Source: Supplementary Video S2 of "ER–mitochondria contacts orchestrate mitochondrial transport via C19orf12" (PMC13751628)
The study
The authors ask where C19orf12, a protein mutated in a hereditary spastic paraplegia and in a neurodegeneration with brain iron accumulation, sits in the cell, and whether it has a role in the transport of mitochondria. They use knockout mice, cultured neurons and human cell lines.

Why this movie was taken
It is part of the description of where the endogenous protein is found. Live human U2OS cells carry a HaloTag knocked into the C19orf12 gene, so the protein is at its natural level; it is labelled with a fluorescent Halo ligand and single molecules are tracked under TIRF illumination. Cyan is the mitochondrial dye PKMito. The red lines appear to be the trajectories of single C19orf12 molecules. Single panel, no treatment. The methods give 10 ms exposures in runs of 250 for the single-molecule channel, but no clock or scale bar is printed and the playback timing is not stated.

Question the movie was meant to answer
Where are single C19orf12 molecules relative to mitochondria, and how, if at all, do they move?

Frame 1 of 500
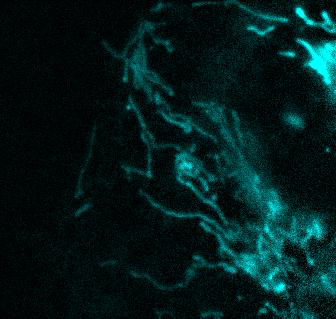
This U2OS cell keeps its mitochondria as a branched network of tubules, which motors elsewhere are known to carry along microtubules (kinesin-1 outward and dynein inward, through Miro and TRAK adaptors) while fusion and fission remodel them. PKMito marks this network: long single tubules reach into the thin cell margin, a few short pieces lie apart, and the tubules crowd and blur together toward the thicker cell body, where some lie outside the thin illuminated layer. The network looks mostly tubular rather than fragmented, so there is no obvious sign of stress, though one frame cannot show whether any mitochondrion is moving.

C19orf12 is a small protein with a hydrophobic, membrane-associating segment, reported by others at mitochondria, the ER and their contacts. Its Halo tag, at natural expression levels, now lets single molecules report their location. A molecule diffusing in the mitochondrial membrane should wander within a tubule's outline; one in the ER could roam between tubules; one carried by a motor should run straight, perhaps off mitochondria altogether; an anchored one should jitter in place. No trajectory has been drawn yet, so C19orf12's position is still unknown. At 10 ms per exposure, a run lasts only seconds, so the mitochondria should serve as a nearly fixed map.

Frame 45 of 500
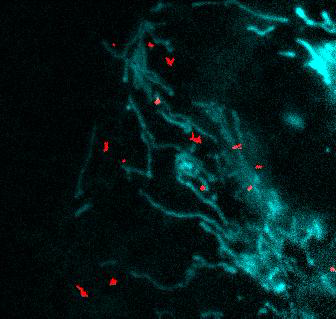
Single C19orf12 molecules are now reporting their position. They appear both on and away from mitochondria, and each moves within a small patch. About a dozen paths are visible, each showing only where its molecule has been in roughly the last 30 frames. Some overlie PKMito-labelled tubules or the crowded network, and others lie beside a tubule or at its tip. Several, including two near the thin cell margin, lie in areas with no visible mitochondrion.

The paths fold back on themselves and stay within roughly one or two tubule widths. One molecule in the gap between two mitochondria moves lengthwise, then turns sideways, and another shifts only slightly along its tubule. This looks like hindered membrane diffusion or tethering; none makes the long, straight run expected of motor-driven cargo, though the observation is brief. The molecules off mitochondria probably sit in ER: the paper's companion recording shows the same trajectories over the same cell with Sec61β as ER marker, and ER fills this region. It is so dense there that overlap alone is weak evidence. Tracking may also miss faster molecules.

PKMito shows one still image, unchanged down to its noise, so it maps the mitochondria but cannot report whether they move.

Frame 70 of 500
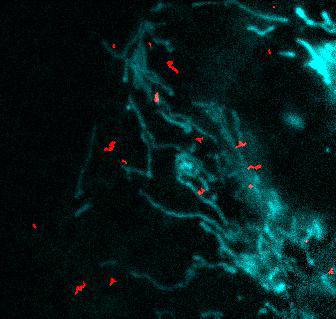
C19orf12 molecules still explore small patches of membrane, but some switch between confinement and short excursions. A molecule off the mitochondria, near the upper tubule cluster, stays in its patch and then slips about two tubule widths to one side. The molecule in the gap between two mitochondria does the reverse, and its path contracts to a small spot. One over the crowded network spreads sideways, while another at a tubule end shifts slightly along its axis. Near the thin margin, a path reverses its slant instead of continuing outward.

Switching like this fits membrane diffusion with transient trapping, perhaps at binding partners or contact sites. The one straight step is too short to suggest a motor. New tracks appear both over the network and far from any mitochondrion. The outermost starts at the edge of the cell's pointed corner, which Sec61β-marked ER fills in the companion recording, so a peripheral ER location is plausible for it.

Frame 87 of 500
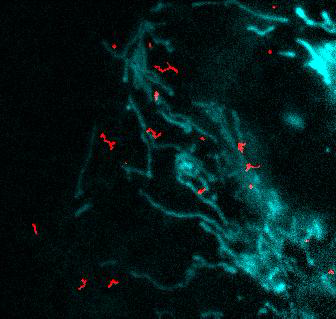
C19orf12 molecules keep alternating between confined and freer movement, and three excursions now bring them toward mitochondria. The one beside the upper tubule cluster leaves its patch, covers most of the distance toward the cluster in a quick early burst, then slows near the tubules. Another, first tracked beside a branch point, zigzags onto that tubule's edge. A third darts toward the long marginal tubule, stops just short and lingers. Their bent, uneven paths fit diffusion through a membrane next to mitochondria, probably ER, with brief slowing near them. But three approaches could be chance, and overlap in projection does not prove transfer between membranes.

Molecules over the tubule end and the crowded network stay confined, as expected if they are held more tightly there. The outermost molecule slides about two tubule widths inward from the cell edge and then pauses, and in the companion recording this path runs onto bright Sec61β-marked ER. That suits a molecule moving in peripheral ER.

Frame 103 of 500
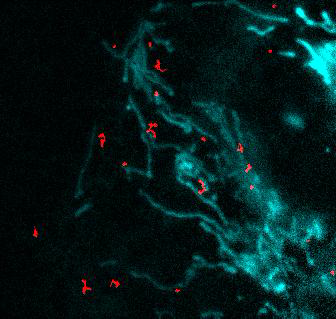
C19orf12 molecules that recently approached mitochondria now behave differently from one another. The one at the branch point leaves the tubule's edge early in the interval and wanders into the space beside it, so that contact was brief. The molecules beside the upper cluster and the long marginal tubule linger instead: their old excursions fade while new, folded steps pile up near the tubules, without clearly entering them. Slowing next to mitochondria without merging into their outline would suit a neighbouring membrane, probably ER, with transient tethering, though ordinary random pauses could look the same.

Pausing is not unique to mitochondria, since the outermost molecule also settles into a small spot far from any tubule. A molecule on the looped mitochondrion moves from its patch along a short arc that roughly follows the loop, as diffusion in a mitochondrial membrane might. The molecule at a tubule tip stays tightly confined, as it has since before frame 45, and a new confined track appears beside the wavy tubule. No molecule makes a sustained, motor-like run.

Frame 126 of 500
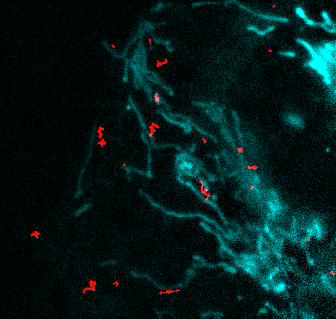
C19orf12's most mitochondrion-aligned movement so far appears in three molecules. The one beside the wavy tubule leaves its tight spot and spreads along the tubule's outer edge, mainly toward the cell margin, in two bursts separated by a pause. It covers about three tubule widths lengthwise and hardly any sideways. The molecule at the looped mitochondrion extends its path down the adjoining limb, and the one near the long marginal tubule shifts along it toward its tip.

Elongated, stop-and-go paths fit diffusion guided by a narrow membrane, either the mitochondrial outer membrane or an ER tubule running alongside. Beside the wavy tubule the outer membrane is the likelier of the two, because the companion recording shows very little Sec61β along this path. The wavy-tubule path is the straightest yet, but too short and uneven to establish motor transport.

Other molecules do not follow this pattern. The one at the branch point bends back toward the tubule's edge, so that contact may recur, while the one beside the upper cluster contracts and then steps away from it, which weakens the case for stable tethering there. The outermost molecule stays confined.

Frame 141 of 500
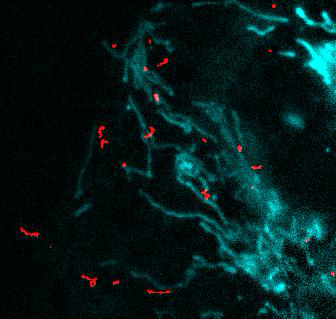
C19orf12's longest, straightest path now parts from the mitochondrion it seemed to follow. The molecule beside the wavy tubule makes another quick burst toward the cell margin, then stalls, now about six tubule widths outward of where it was first seen; it keeps nearly straight where the tubule bends away. This weakens my earlier idea of guidance by the mitochondrial outer membrane and favours a separate track. In the companion recording this stretch crosses a gap with almost no Sec61β, so an ER tubule is not supported there, unless one too thin to see or formed at another time carried it; a microtubule remains possible.

The outermost molecule, far from any mitochondrion, leaves its small spot and extends stepwise outward by about three tubule widths. Its neighbour swaps one side excursion for another in a single burst, then pauses. Both lie over dense ER, where such starts and stops fit diffusion along membranes, though brief motor-driven movement cannot be excluded.

The branch-point molecule returns across the tubule's edge, while the one at the looped mitochondrion contracts into a compact patch. A newly tracked molecule stays confined on the upper cluster. The path near the long marginal tubule now has a gap, so I may have merged two molecules.

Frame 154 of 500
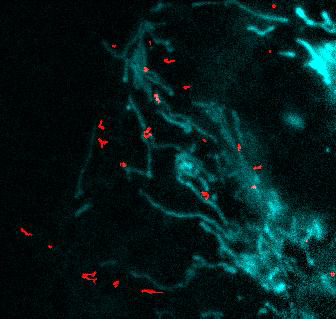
C19orf12 molecules off the mitochondria now show that their excursions can reverse. The one next to the outermost molecule stops at the end of its outward excursion, then doubles back close to its old path and ends slightly inward of where it began. Its path overlies bright Sec61β-marked ER in the companion recording, so this retracing is best read as diffusion along ER membrane, and it argues against steady one-way motor transport there. The molecule beside the wavy tubule stays stalled for most of the interval, then makes one late burst of about one and a half tubule widths toward the margin, again off the mitochondrion and without reversing. The outermost molecule pauses near its outer end.

At the branch point, the molecule recrosses the tubule and folds its path over it, so this contact now looks recurrent, perhaps through weak tethering. Near the long marginal tubule, both separated paths gain new steps, which confirms that I had merged two molecules. The molecule beside the upper cluster keeps drifting away.

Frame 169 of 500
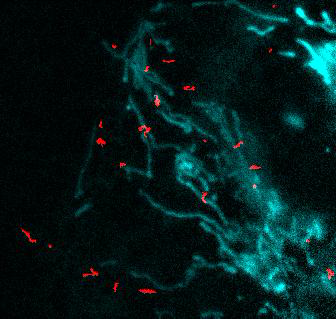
C19orf12 molecules now pause or turn back, but not all in the same way. The molecule beside the wavy tubule gains almost no ground toward the margin: its older inward segment fades early, while new steps fold over the outer portion of its path. This is a stall rather than a reversal, and it keeps the ground already gained. The outermost molecule, after its outward excursion, pauses and then moves inward, at first along its old line and then off it, ending about one tubule width to the side of where it set out. Such a return fits diffusion in a broad, ER-filled corner of the cell better than shuttling on a single track, though a tug-of-war between motors could also reverse direction.

At the branch point, the molecule crosses to the opposite side of the tubule, still folding its path around it, so this contact has lasted longer than most. The molecule on the looped mitochondrion leaves its patch in a late burst across the limb, while one of the pair near the long marginal tubule settles into a tighter patch. Off the mitochondria, confinement also comes and goes, so it is not specific to them.

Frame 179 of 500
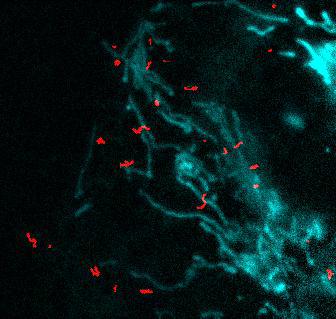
C19orf12 molecules that had stayed near mitochondria now move off them, which fits loose, reversible association better than firm anchoring. The branch-point molecule, after repeatedly crossing its tubule, spreads steadily toward the cell margin and ends about two tubule widths away. The molecule at the looped mitochondrion goes on across the limb and curves into the gap toward the next tubule. That weakens my earlier reading of its arc as diffusion in the mitochondrial membrane; its path overlies Sec61β-marked ER in the companion recording, so it is probably in ER crossing the limb. The molecule at a tubule tip leaves its tight spot and zigzags inward beside the tubule, diverging from it.

Others do the opposite: the one over a tubule end contracts to a small spot, and the outermost molecule's neighbour steps inward and folds into a patch less than about a tubule width from the tip of a short marginal mitochondrion. One of the pair near the long marginal tubule disappears, through bleaching, departure or lost tracking. New confined tracks appear beside the upper cluster and in the crowded network.

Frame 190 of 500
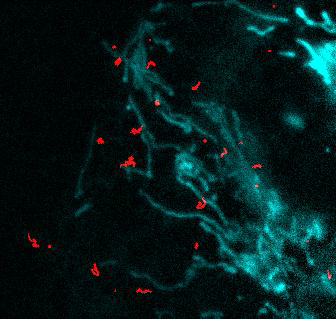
C19orf12 molecules that recently left mitochondria now mostly settle just beside them, so whatever slows them does not require the mitochondrial surface. The branch-point molecule folds its new steps into a patch on the margin side of its tubule and does not recross it, while the molecule from the looped mitochondrion fills a compact patch in the gap. The one at the tubule tip makes a quick sideways burst midway through, then lingers next to the tubule. Such patches could be ER junctions or sheets where diffusion is locally trapped, though chance pausing would look similar.

The molecule that had drifted away from the upper cluster now ends, through bleaching, departure or lost tracking, so its fate is unknown. A second molecule, in the open area between that cluster and the brightest mitochondria, stops shifting sideways and turns sharply in an early burst, then slows. On the cluster itself, another molecule bends sharply and comes off its edge. A new, small track appears in the gap near the wavy tubule's inner end. Several other paths shrink without new steps. No molecule makes a sustained run.

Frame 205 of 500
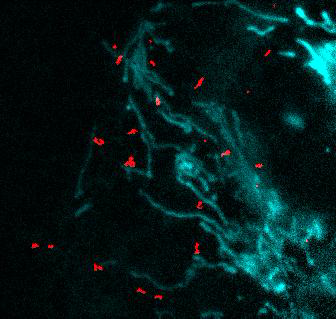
C19orf12 molecules continue to pass between traps and brief excursions, and two now renew contact with mitochondria. The one near the long marginal tubule spreads sideways around mid-interval until its path meets the tubule. The recently detected molecule near the wavy tubule's inner end leaves its spot and extends stepwise toward the tubule, stopping just short. Both fit membrane diffusion alongside mitochondria, though a projected overlap cannot show docking.

Other molecules make similar moves in open areas: one between the upper cluster and the brightest mitochondria makes a single short, straight burst and then stalls, so bursts do not depend on heading for a mitochondrion. The branch-point molecule drifts slightly farther from its tubule, while the molecule from the looped mitochondrion stays trapped in the gap, its old arc fading. The outermost path shrinks to a small spot as its excursion expires, which marks a pause rather than a return. A new track appears just outside the wavy tubule.

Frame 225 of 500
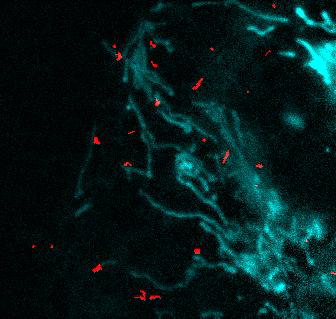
C19orf12 molecules keep shuttling and pausing, and one off the mitochondria now reuses its own line. The molecule between the upper cluster and the brightest mitochondria first contracts, then late in the interval re-extends along the same slant. As with the earlier reversals, this fits diffusion along a narrow membrane, probably an ER tubule, better than one-way transport. A molecule over the edge of the crowded network swings from a sideways patch into a slanted line that cuts across the local mitochondria, so the mitochondrial membrane is unlikely to guide it.

Next to the wavy tubule, one molecule contracts beside its inner end without entering. Outside it, the molecule that had made the long outward path and then stalled hops sideways by more than a tubule width early on, onto a nearly parallel line, and then spreads along that line, outward as well as inward, until its path nearly meets that of its newer neighbour, so their identities could be confused from here. A change of line is not what a motor on a single microtubule would do; faint Sec61β strands lie near both lines in the companion recording, so crossing between thin ER tubules is possible.

The outermost pair fade to dots and the molecule in the gap disappears, through bleaching, departure or lost tracking.

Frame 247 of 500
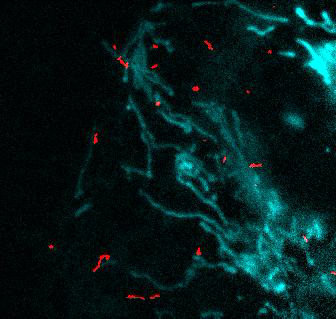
C19orf12 molecules again leave traps in short bursts, three of them along or toward mitochondria. The molecule at the tip of the short marginal mitochondrion moves inward early, pauses, then turns sharply in a second burst that runs alongside that mitochondrion. The one on the outer side of the upper cluster advances stepwise until it overlaps the cluster's edge tubule, and the one by the long marginal tubule turns its path lengthwise along it. A sharp bend after a pause could mark a junction between ER tubules and argues against one continuous motor run, though a motor switching tracks is possible.

Outside the wavy tubule, the molecule with the long outward path advances about one and a half tubule widths farther toward the margin, mostly early, then slows, which leaves a nearly straight path. It now lies about ten tubule widths outward of where it was first seen, reached in bursts, long pauses and one sideways hop, with only small backward steps. That net advance is the best case so far for guided movement, but its halting pace also fits diffusion along thin tracks. It separates from its neighbour, easing my concern about confused identities. In open cytoplasm, one path collapses into a compact patch while another lengthens, so trapping and release still occur without mitochondria. Several tracks end, including the outermost.

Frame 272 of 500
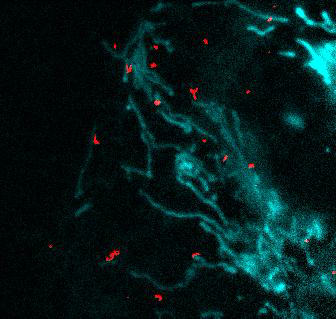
C19orf12 molecules that had just reached mitochondria now mostly linger there, with one exception. The one beside the short marginal mitochondrion keeps moving: as its outer segment fades it passes along the mitochondrion by about another two tubule widths, then folds into a patch at its inner tip, slightly farther from it than before. The one at the upper cluster works its way onto the edge tubule and stays, and the one by the long marginal tubule barely shifts. At the bend of the wavy tubule, a molecule turns sideways in one early step, then sits against the tubule's end. These dwells would suit transient capture at mitochondria, perhaps at ER contacts.

Similar pauses occur elsewhere, however, and the molecule in open cytoplasm does the opposite: its patch loosens, then a late burst carries it toward a nearby tubule end, stopping just short. The molecule with the long outward path gains no further ground, and its trail vanishes from the inner end outward, through bleaching, departure or lost tracking. Its whole advance was slow and interrupted, but it ended near its farthest point outward, so it was not simply undone by reversal. One new track appears on a long tubule near the brightest mitochondria.

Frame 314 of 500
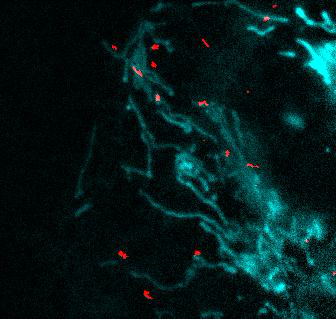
C19orf12 molecules keep exchanging free movement for trapping, and two now reach mitochondria and stay. The one from open cytoplasm completes its approach in an early burst to the nearby tubule end, pauses, then spreads sideways over it while its approach path expires. The one on the upper cluster's edge steps inward, tightens briefly, then extends in a short slanted line across the cluster. Both fit capture and continued slow diffusion on or against mitochondria, and the molecule at the wavy tubule's bend remains held there.

Capture is not general, though. The molecule beside the short marginal mitochondrion drifts inward past its tip and settles in the gap, so that contact did not last. Outside the wavy tubule, another shifts toward the margin by about two tubule widths, then turns and folds, again short of a sustained run. A third, far from any tubule, stretches into a short line. The long marginal tubule's track ends, through bleaching, departure or lost tracking.

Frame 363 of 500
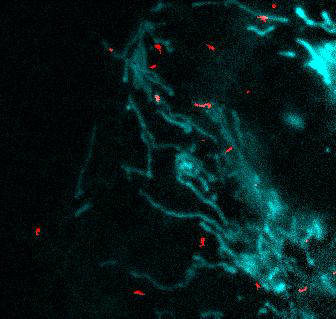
C19orf12 molecules held at mitochondria now part ways: one comes loose, another moves but stays on its tubule. The one at the wavy tubule's bend steps off early, folds through the gap toward the neighbouring tubule and settles about two tubule widths away, on neither mitochondrion. The molecule at the tubule end beside the crowded network tightens, waits, then in a late burst slides about two tubule widths along that tubule to its tip without leaving it. The release fits weak, reversible tethering by a molecule in neighbouring ER, while the slide fits diffusion in, or closely along, the mitochondrial outer membrane; ordinary pauses could still explain the first.

Over the crowded network, another molecule's patch opens into a short line cutting across the local tubules, so mitochondrial membrane is unlikely to guide it. In contrast, one on the long upper tubule spreads along it and stays.

The molecule outside the wavy tubule shifts toward the margin, then stalls. The upper cluster's slanted track ends, through bleaching, departure or lost tracking, and a new confined one appears far out at the margin.

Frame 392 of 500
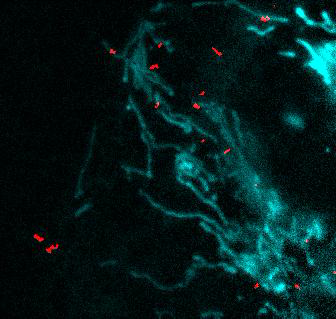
C19orf12 still moves by trap and release where no mitochondrion is visible. The newest molecule far out at the margin leaves its patch in an early burst toward the cell's interior, slows after about one tubule width, and then refolds its path. A second molecule appears close by, stays compact at first, and later zigzags inward. Both lie over dense Sec61β-marked ER in the companion recording, so such similar behaviour side by side fits diffusion through shared peripheral ER, and the moves are too short and jagged to suggest motors.

The molecule that slid along the tubule end beside the crowded network stays at that tubule's tip, folding into a small patch as its excursion expires, so its association with this mitochondrion continues. In open cytoplasm, another first tightens and then lengthens inward late. The molecule on the long upper tubule also remains there, shifting only slightly along it, so some associations outlast the brief contacts.

The tracks outside the wavy tubule and in the nearby gap end, through bleaching, departure or lost tracking.

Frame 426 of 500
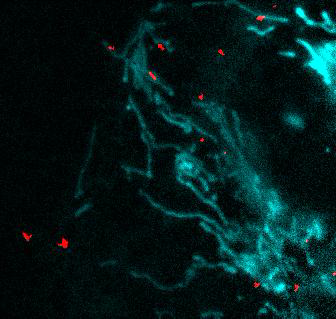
C19orf12's two molecules far out at the margin now part, which supports diffusion over directed transport. Having both moved inward earlier, the outer one reverses, extends outward by about two tubule widths, then curls into a patch. Its neighbour continues inward by a similar distance in the first half of the interval, then folds into a compact patch. Opposite moves by near neighbours, each ending in a pause over ER with no visible mitochondrion, fit diffusion and local trapping in peripheral ER, though opposing motors could also pull them apart.

At the upper cluster, a molecule makes one early turn and burst, then pauses; as its older segment fades, what remains is a short line slanting along a tubule, as guidance by a mitochondrial or adjoining membrane might give. The molecule on the long upper tubule again shifts slightly along it without leaving, so this association persists. In open cytoplasm, another contracts to a spot. Two tracks at tubule ends beside the upper cluster and the crowded network end, through bleaching, departure or lost tracking; the second had kept to its tubule end to the last.

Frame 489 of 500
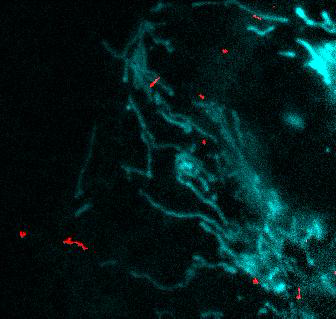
C19orf12's strongest release in this interval happens away from mitochondria. The inner of the two molecules at the far margin stays in its compact patch for the first third, spreads gradually sideways, then makes a late burst inward of about two tubule widths. Its path is bent and ends short of the nearest small mitochondrion, over bright Sec61β-marked ER in the companion recording. Its outer neighbour stretches briefly outward, then settles again. Trapping followed by sudden release still fits diffusion in peripheral ER; a motor could also start suddenly, but no run is sustained.

On the upper cluster, the molecule bends early and ends with its path running almost across its former slant, so my earlier suggestion of guidance along a tubule now looks weak. Beside the crowded network, another makes one late straight burst and stalls. The molecule on the long upper tubule spreads along it and then contracts without leaving, so that association persists. Both tracks on the upper cluster's side branches end, through bleaching, departure or lost tracking.

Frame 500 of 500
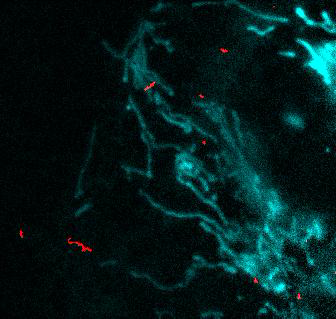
C19orf12 ends the movie as it has behaved throughout, with brief excursions followed by trapping both on and off mitochondria. The inner molecule at the far margin gains a little more ground inward at the start, then stops and folds new steps over the inner part of its path while its oldest segment fades. Its late burst therefore did not become a sustained run, which favours diffusion in peripheral ER, over which it lies, rather than motor transport. Its outer neighbour stays confined, and the molecule beside the crowded network remains stalled as its straight path expires.

On the upper cluster, a molecule advances about one tubule width along its new slant, cutting across the local tubules. The track on the long upper tubule ends early, through bleaching, departure or lost tracking, with no visible step off, so its association lasted as long as it could be followed.

Because PKMito is a single still image, this movie locates C19orf12 near and away from mitochondria but cannot test a role in their transport. The ER assignment rests on the companion recording with Sec61β, and it holds better for the marginal molecules than for the one outside the wavy tubule.

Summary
C19orf12 at natural levels appears as sparse single molecules that alternate between trapping and short excursions, both on and away from mitochondria. By frame 45 paths lie over PKMito-labelled tubules, beside them and in areas with no visible mitochondrion. From frames 70 to 103 molecules leave patches, approach tubules and often linger. One molecule beside the wavy tubule advances about eight tubule widths toward the margin by frame 190, continuing straight where the tubule bends away, and about ten by 247, in bursts and long pauses; others reverse (154–169). Contacts at the branch point, looped mitochondrion and wavy tubule's bend loosen (179, 190, 363), whereas the molecules at the tubule end beside the crowded network and on the long upper tubule stay until their tracks end (before 426 and after 489). A marginal molecule makes a late inward burst before 489, then stalls by 500.

Diffusion through membranes with transient trapping explains most of this. The companion recording shows the same tracks over Sec61β-marked ER, and the marginal molecules lie in dense ER. Visible tracks fall from about 25 to 10, probably partly through bleaching. The mitochondrial image is one still, repeated in every frame.

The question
The movie answers this partly. It shows C19orf12 molecules overlying mitochondria, beside them and clearly away from them (frames 126, 190, 314), so in this cell the tracked protein is not confined to mitochondria. It also shows movement: confined jitter, short bursts, reversals (154, 169) and occasional elongated paths (126, 500). I saw no long, uninterrupted run, but motor-driven steps are not excluded, particularly for the wavy-tubule molecule.

It does not prove contact where paths overlap tubules: in projection the paths overlap mitochondria about as much as the same paths shifted a few tubule widths aside (24% against 22% of path area), and the same holds for the dense ER (55% against 52%). Nor does it give speeds, because scale and playback timing are missing. A still mitochondrial image cannot test mitochondrial transport.

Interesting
First, some elongated paths keep one line without following a mitochondrion (126–141, 225, 500). The wavy-tubule molecule's net advance is roughly twice what its own steps would give at random, but it is among the most directional of about 40 tracks, so chance is possible. Much of its path crosses a gap with little Sec61β, so a microtubule or a very thin ER strand could guide it. I am confident of the shapes, unsure of the cause. Tracking with a microtubule marker and a live ER image, calibrated displacement analysis, and nocodazole or motor inhibition would help separate these.

Second, approaches to mitochondria can end in a dwell and then release (branch point, 87–179; wavy tubule's bend, 272–363) or in staying (tubule end beside the crowded network, from about 300). This could be weak tethering at contact sites; for comparison, the ER tether VAPB stays at ER–mitochondria contacts for a median of about half a second [PMC10830423]. But similar pauses occur elsewhere, and my confidence is low. Dwell times should be compared with shifted mitochondrial masks over many cells, and after loss of candidate tethers.

Third, small confined tracks persist or recur at nearly the same places, on the upper cluster (126–314) and between tubules (126–500), and about a quarter of the longer tracks never leave a spot half a tubule width in radius. They may mark an anchored pool or preferred binding sites; repeated detection or stuck dye is possible. I am moderately sure of the recurrence, not its meaning. Untagged cells with ligand, fixed-cell controls and two-colour sparse labelling could test it.

